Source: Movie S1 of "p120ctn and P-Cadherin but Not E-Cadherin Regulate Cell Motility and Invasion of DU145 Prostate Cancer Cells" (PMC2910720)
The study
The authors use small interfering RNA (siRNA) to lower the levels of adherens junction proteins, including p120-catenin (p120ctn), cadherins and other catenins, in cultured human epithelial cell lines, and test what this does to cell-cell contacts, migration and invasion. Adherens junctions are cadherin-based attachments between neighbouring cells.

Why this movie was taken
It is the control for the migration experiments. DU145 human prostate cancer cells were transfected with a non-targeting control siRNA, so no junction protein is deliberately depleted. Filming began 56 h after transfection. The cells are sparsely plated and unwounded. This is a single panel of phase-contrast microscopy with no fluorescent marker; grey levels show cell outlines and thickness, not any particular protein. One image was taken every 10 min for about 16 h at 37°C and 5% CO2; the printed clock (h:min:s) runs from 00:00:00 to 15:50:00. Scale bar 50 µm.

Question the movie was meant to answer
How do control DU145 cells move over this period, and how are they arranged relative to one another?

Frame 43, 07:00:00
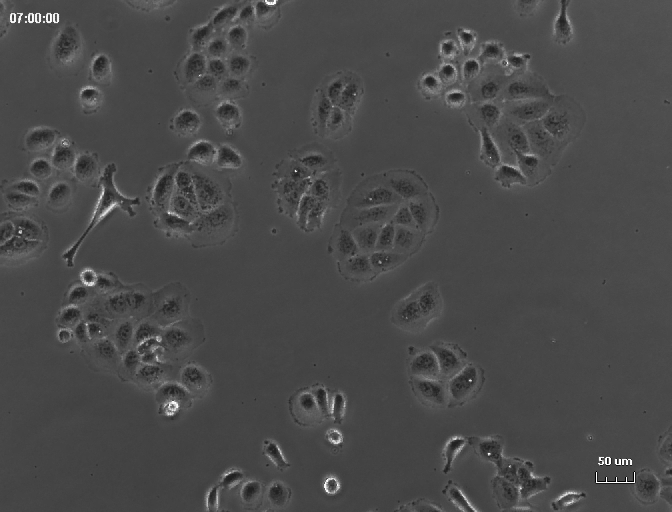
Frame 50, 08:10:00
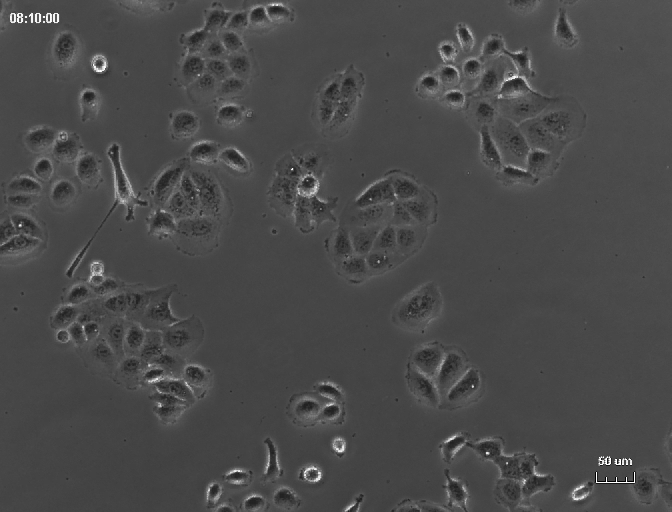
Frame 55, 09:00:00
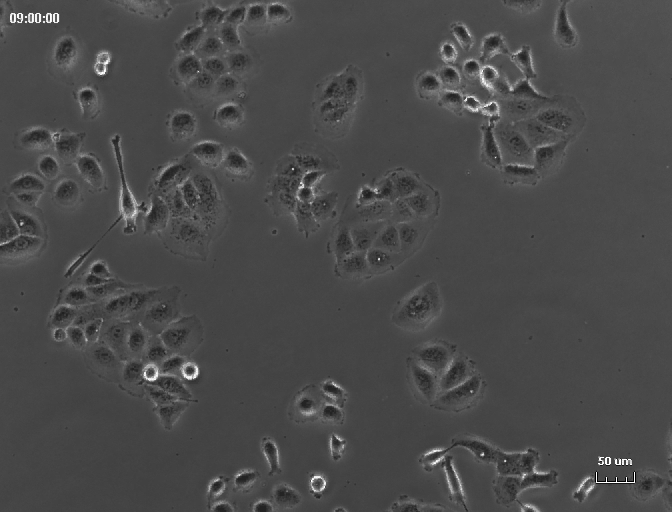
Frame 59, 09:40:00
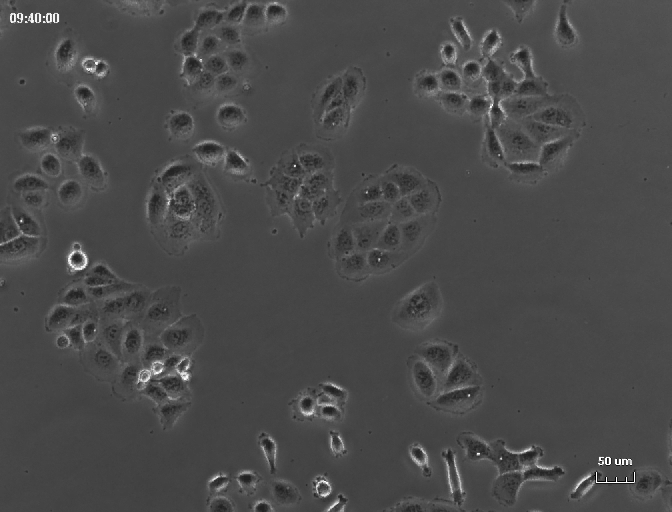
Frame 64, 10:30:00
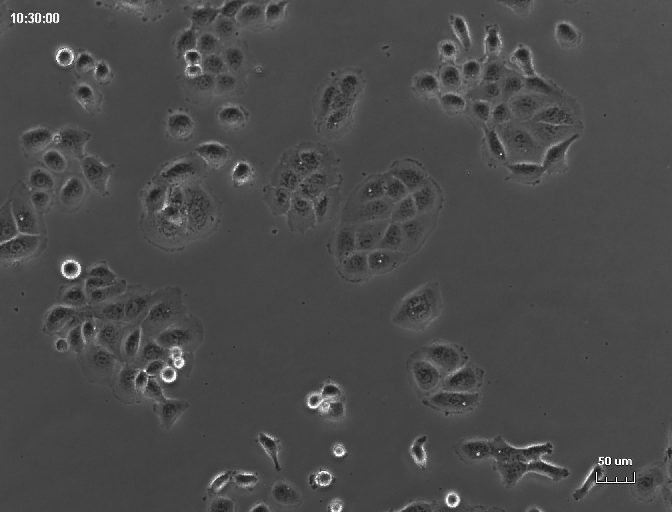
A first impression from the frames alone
Two abutting cells lose their border and the joint cell divides into three. Seen: the sharp border fades between 06:30 and 06:50, two nuclear regions share one outline and become one central mass by about 08:00. The cell rounds at 12:40-12:50 into an unusually large sphere and gives three bodies by 13:30, which flatten into three abutting cells by 14:20. Established: cells with extra centrosomes often build multipolar spindles. Inference: fusion, or late reopening of an incompletely abscised division, created a tetraploid cell within about 6 h of mitosis. The full sequence from border loss to a spread three-cell family is rarely caught in unlabelled control cells. It also shows that a control field can produce ploidy change without a junction protein being targeted.

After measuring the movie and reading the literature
Two touching cells merge, then split into three
In one pair of control prostate cancer cells, the visible line between two touching cell bodies vanished within about ten minutes, the two dark nuclear areas came together, and six hours later the whole outline rounded into one large sphere that split into three cells; whether the two were ever fully separate cells cannot be seen.

What could not be tested comes first. This is one event in one pair, filmed without any label. No test of cytoplasmic continuity, DNA content or spindle poles is possible, and the pair is already present at frame 1. The one available check on whether the partition was complete, tracing the line to both free edges, came out against it.

The visible sequence is real. Two abutting DU145 cell bodies share a straight bright line scoring 23-44 grey levels in 40 of 40 frames. It scores 13 at frame 41, 6.5 at frame 42 and at most 13 in 36 of 36 later frames before rounding. Field brightness is steady and neighbours stay sharp. The two dark nuclear areas then overlap and form one central mass by about 08:20-09:10. The outer outline does not change at the loss, and a faint ridge lingers for about half an hour.

Six hours after the loss the outline rounds into one sphere of about 27.6 um, against about 18-24 um for most round bodies. One sphere at frame 81 is three lobes at frame 82, then three flat cells. One of the three daughters later shows two unequal dark masses. Size alone proves little, since other large spheres split in two.

I give about 50% to a partition opening, by fusion or by late failure of an earlier division, which cannot be separated here. A cell that was binucleate from the start, with a cleft between its nuclei, is nearly as likely (about 38%). Ordinary sister borders also fade towards the rim, so the edge test does not decide. Overlap or cell-in-cell is about 10%.

The full sequence was found in 0 of 4 other movies opened, but only 2 of these were screened for border loss, one of them too crowded to count for much. Possible three-lobed divisions in the other DU145 films, one in each, were not followed to three clear daughters.

The passages of the source text returned by search do not mention it. Fig 2A prints the pair with its line at 0 h and without it at 8 h; the 16 h crop omits it. Figs 3-9 and S1-S3 remain unopened. The route is known: in unheated MGC-803 and MCF-7 cells, 0.2-0.4% of pairs fuse spontaneously and 71-91% of fused cells divide multipolarly. What remains is one possible DU145 example. It supports no rate and no statement about junction proteins.

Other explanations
(1) Already one binucleate cell (about 38%), the line being a cleft between two bulging nuclear regions; it could still divide into three. For: line not seen to reach either edge, outline unchanged, edge notch near the line's extension outlasts it. Against: contrast 30-44 in most frames, versus about 17 between the two masses inside the later daughter; abrupt end.
(2) Two separate cells overlapping or one inside the other (about 10%), both rounding and only one dividing. For: phase contrast cannot show membranes, and only three bodies result. Against: one large round sphere, no inner vacuole or halo recognised at frames 46-76, three similar lobes in the same interval.
(3) Focus or display artefact (about 2%): neighbours stay sharp and brightness is steady.
(4) Two successive cuts, compatible with any of the above: no two-body stage in the frames, but a second cut within 10 min cannot be excluded.

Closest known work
Nearest: PMC6721694 (opened, passages read). Live imaging of MGC-803 and MCF-7; in unheated controls 0.2% and 0.4% of pairs fused spontaneously, and 70.6% and 90.9% of fused cells then divided multipolarly. Cytokinesis failure occurred in about 0.3-0.4% and was also followed mostly by multipolar division (63.6% and 70.8%). Same: two contacting control cells become one and then divide multipolarly. Differs: cell lines. Left as new: only one possible DU145 example, with the cause unresolved.
PMC13325660 (opened, passages): spontaneous viable tripolar mitosis in MCF10A at about 1-2%, and notes that multipolar mitosis is often preceded by cytokinesis failure. Differs: cell line, nuclear label.
PMC2289843 (opened, passages): tripolar and tetrapolar divisions in cancer lines with labelled chromosomes, including a tetrapolar metaphase ending in three nuclei; no preceding border loss in the passages read.
PMC5438690 (not opened; abstract opening only): binucleated cells in spheroids.
One search naming DU145 and fusion with multipolar mitosis found no DU145 match in titles or abstract openings.

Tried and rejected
A first border-loss detector missed the known event, so its negative result was discarded. A line filter recovered it; a check showed main-movie strips but no printed counts. The faster version gave 5 main-movie hits: the target, three others viewed in a check (cell tail, lifting edge, shifting border) and one at (27,191) not viewed. Its 4 si-p120ctn hits were free cell edges; its 6 si-control wound hits were unconvincing in crowded fields. It produced nothing for the si-p120ctn wound movie. Sphere size alone was rejected as proof of doubling because other large spheres split in two. Suspected three-lobed divisions in other movies were weakened on review: in the si-p120ctn wound movie, three bodies at frame 96 look closer to two by frame 99, and the si-control wound case is mixed with neighbouring cells. Other three-body clusters involved neighbours or dying cells. MCF10A control divisions were viewed only as a montage, with no convincing three-way split noted.

